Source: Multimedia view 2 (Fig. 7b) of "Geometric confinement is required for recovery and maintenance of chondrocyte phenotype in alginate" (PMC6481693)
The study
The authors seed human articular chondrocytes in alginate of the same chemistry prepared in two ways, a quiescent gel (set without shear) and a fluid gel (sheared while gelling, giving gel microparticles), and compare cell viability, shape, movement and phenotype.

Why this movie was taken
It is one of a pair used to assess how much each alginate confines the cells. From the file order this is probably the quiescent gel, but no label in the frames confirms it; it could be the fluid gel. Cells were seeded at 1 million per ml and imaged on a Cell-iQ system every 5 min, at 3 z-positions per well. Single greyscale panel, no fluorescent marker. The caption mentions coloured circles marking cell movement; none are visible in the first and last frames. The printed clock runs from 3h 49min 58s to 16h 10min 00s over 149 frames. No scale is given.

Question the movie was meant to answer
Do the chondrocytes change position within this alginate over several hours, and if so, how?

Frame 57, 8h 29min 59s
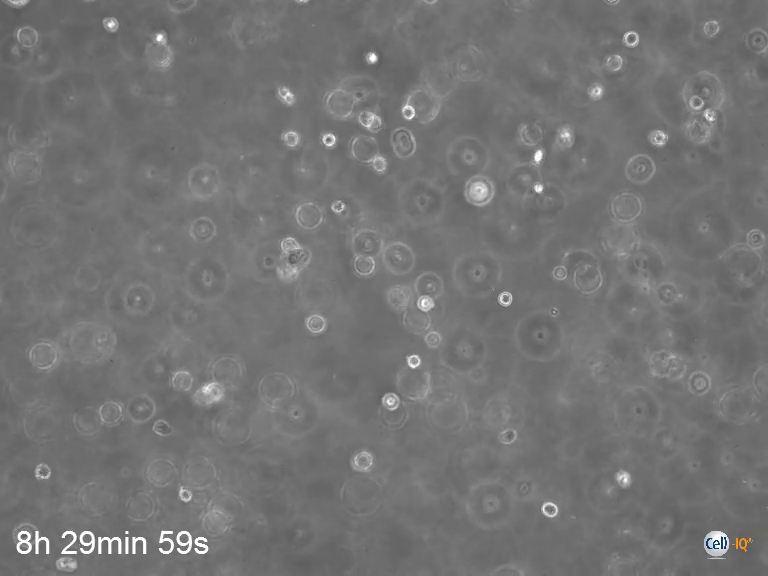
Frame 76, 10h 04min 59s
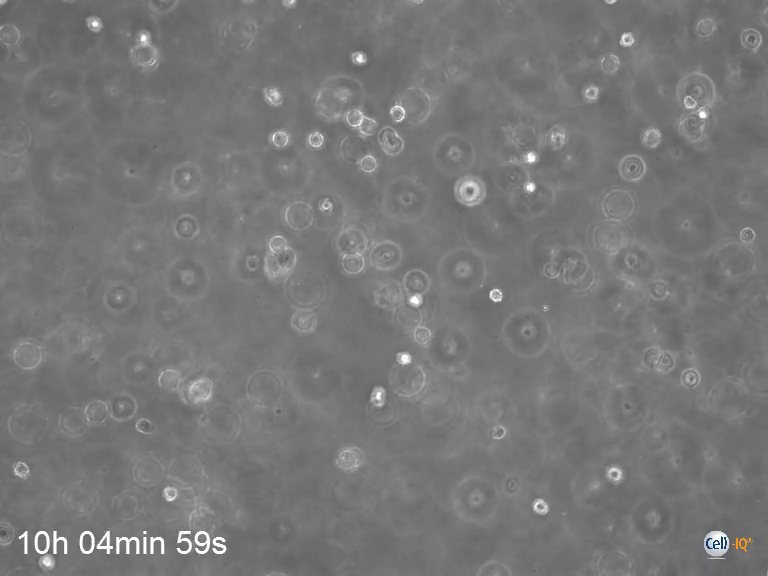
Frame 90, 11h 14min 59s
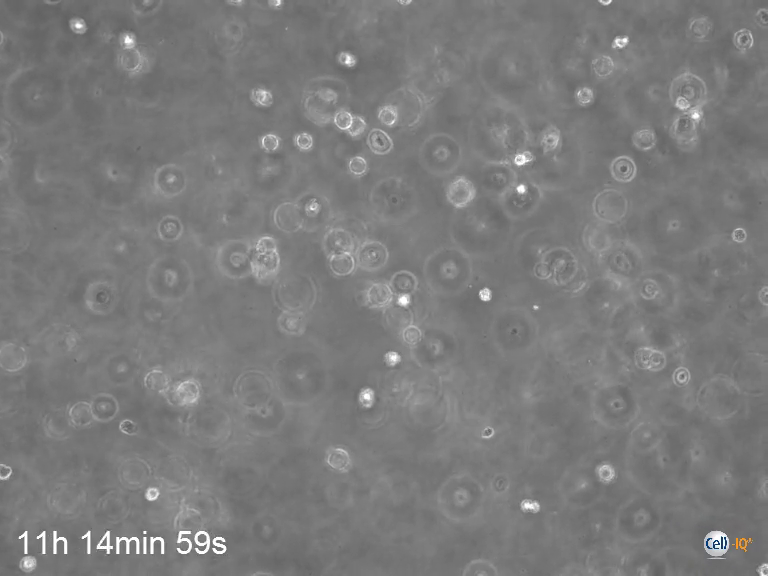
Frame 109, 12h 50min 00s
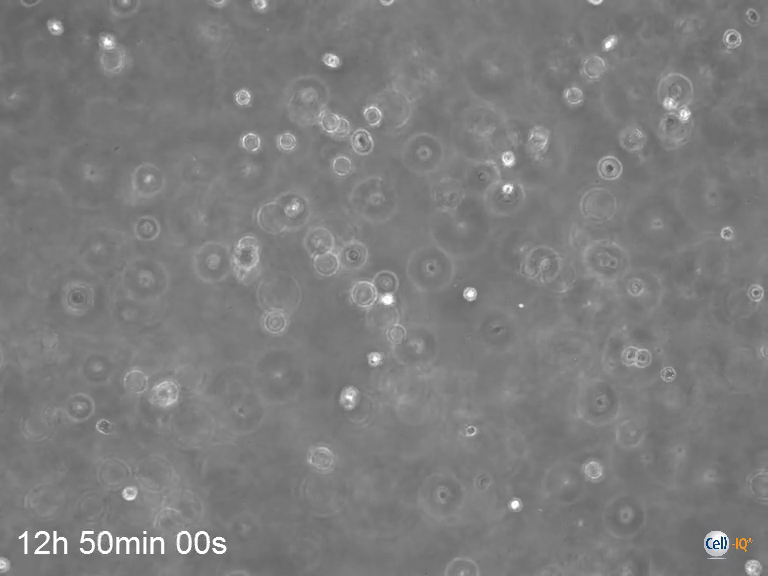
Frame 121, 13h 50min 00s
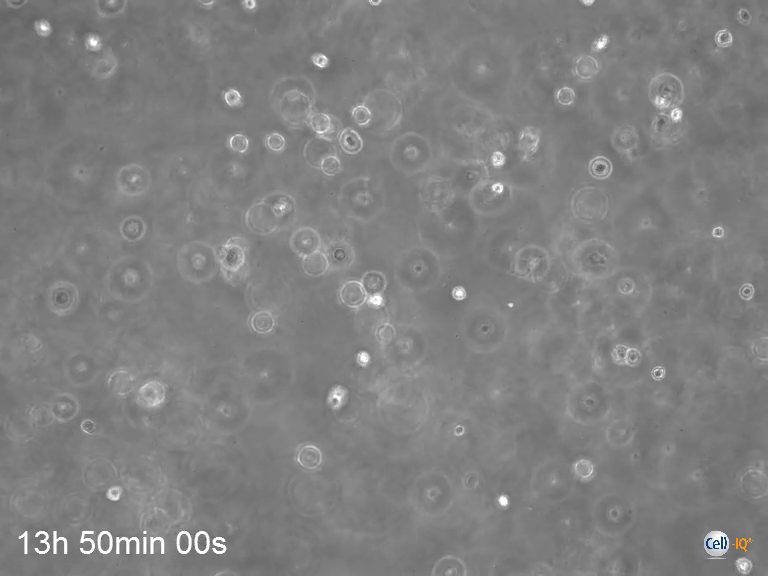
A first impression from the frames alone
The ragged, granular phase lasts a similar 3 to 4 hours in three cells that enter it at different times. Frames show each cell go from bright and compact, to ragged and granular, to a wider, smooth, pale rim. The central-chain cell turns granular at about 8h00-8h20 and has a smooth rim by about 11h35-11h55. The cell below left is textured from about 9h05 and rimmed by 12h15-12h35. The large cell turns granular at 10h30-10h50 and is crisp by 14h20-14h45. The ragged phase therefore lasts about 3.3 to 4 h each time, although onsets differ by more than 2 h. The notes report the sequence but not this matching duration. Shared focus change would act at one clock time, not at one delay after each cell's own onset. Inference: an internal timer, such as an energy-limited blebbing phase ending in cortical recovery or in balloon-like secondary necrosis. Known from other cells: blebbing needs ATP and actomyosin, and late lysis can leave a smooth, pale, swollen body. The sample is only three cells.

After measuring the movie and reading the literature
Two cells turn ragged; no shared timer shown
In this gel two of the three named cartilage cells abruptly turn ragged at different times and later show a smooth wide rim, but the third fades slowly without such a change, and the ragged or pale phases we could score do not share one duration.

Human chondrocytes in alginate were filmed for twelve hours to see whether they move. The first reader saw three cells go from bright to ragged to smooth-rimmed and proposed that the ragged phase always lasts 3.3-4 hours. Cause cannot be tested here: there is no death marker, and only one focal view is supplied.

Two of the three named cells do what was described. After drift correction, cell A loses its bright outline at about 8h05 and cell C at about 10h40, within one to five frames, and each turns irregular. The texture of A changes more from frame to frame than in any of 33 bystanders at that time, and that of C more than in 36 of 37. A coarser tile map gives a weaker ranking for C, with 7.5% of tiles changing more. Whole-field sharpness has no step, so a shared focus change does not explain these two onsets.

Cell B is different. It fades gradually, and 30 of 34 bystanders change more than it does. Of five further cells found by dimming, D shows an intermediate event (3 of 47 bystanders lower), E a weak one, and F, H and I none. So four of eight scored cells, including one of the reader's three, show nothing that slow defocus could not produce.

Durations do not rescue the timer. A, B and C last 3.2, 4.4-4.8 and about 3.3-3.8 hours; D and E 1.8-1.9 and 1.8; F, H and I, by eye only, about 0.6, 0.75 and 5. Over all eight, durations scatter as widely as onsets (SD 1.70 h each). In favour of the reader, in the five with a rebound they scatter less than onsets (1.1-1.2 against 2.2-2.4 h). But these cells are not one class, and among the clear or intermediate events A, C and D, the third is about half as long. Two cells cannot establish a timer or exclude a narrow one.

The biology is inferred. Abrupt loss of refractility and a pale wide rim, with brightness never regained in five of five rebounding cells, fit injury or death with late swelling, a sequence already described by label-free imaging in other cells (also 34). Transient blebbing is known in freshly plated cells but is shorter. The rims that end the phase in A and B coincide with ordinary field changes, and rims also widen in cells without an event, so swelling is uncertain.

The paper shows what looks like this field in Fig. 7b and plots displacement only; the passages read and Figs 3 and 4 do not show these changes. The fluid-gel movie could not test repetition. The finding is ordinary.

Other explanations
1. Reader's timer: about 5%. For: A and C are close (3.2, 3.8 h), and durations of the five rebounding cells scatter less than onsets. Against: n = 2 clear events; B shows no event at onset; D, the next best event, lasts 1.8-1.9 h; all eight span about 0.6-5 h; 12% of all triples are at least as tight as A-B-C.
2. Reversible, non-apoptotic blebbing with recovery of a smooth cortex: about 15%. For: a crisp rim returns in A and C; blebbing that stops is known in freshly plated cells. Against: brightness is not regained in 5 of 5; the phase lasts hours rather than about 40-60 min.
3. Mainly focus, cells passing through the focal plane of a drifting gel: about 25% as the whole explanation, likely for B, F, H, I. For: no texture event in those 4; drift of up to about 75 px in x; bright-centre/dark-centre cycling beforehand. Against, for A and C: abrupt change not shared by bystanders. D's rim appears within one frame, with no tile changing more, which slow defocus does not explain.

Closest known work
Nearest: PMC6994697 (passages opened), label-free phase imaging of dying cells: blebbing then membrane rupture and secondary necrosis, or blebs and swelling before rupture. Same: order of events. Differs: drug-treated prostate lines with death reporters.
PMC5216131 (passages opened): apoptotic macrophages bleb, then balloon in DFNA5-dependent secondary necrosis. Differs: drug or virus, molecular readout.
PMC6414319 (passages opened): freshly plated stem cells bleb, then stop or die. Differs: shorter, on a substrate.
PMC6288192 (passages opened): dynamic blebbing over 4 h in apoptotic Jurkat cells.
PMC10329692 (passages opened): neurons recover after blebbing once stress is removed.
PMC9287242 not opened: review of chondrocyte death.
Left as new: at most the setting (two clear cells in alginate, no marker); a common duration is not shown.

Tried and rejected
A ridge-coherence score for 'smooth rim' was not specific: it fits radius freely and reads 80-100% even in A's ragged phase, so ends rest on brightness rebound and on the eye. The first automatic onset for C (91) came from too wide a window. A field-wide decorrelation search gave 77 candidates, mostly moving, overlapping or elongated cells; those viewed added no clear further example. Cell G turns from rim to ragged at frame 143, with no end visible. The first bystander run stopped on a seed error and was repeated; its value for A (0.46) differs from the repeat (0.32) because the seed differs, with the same ranking.

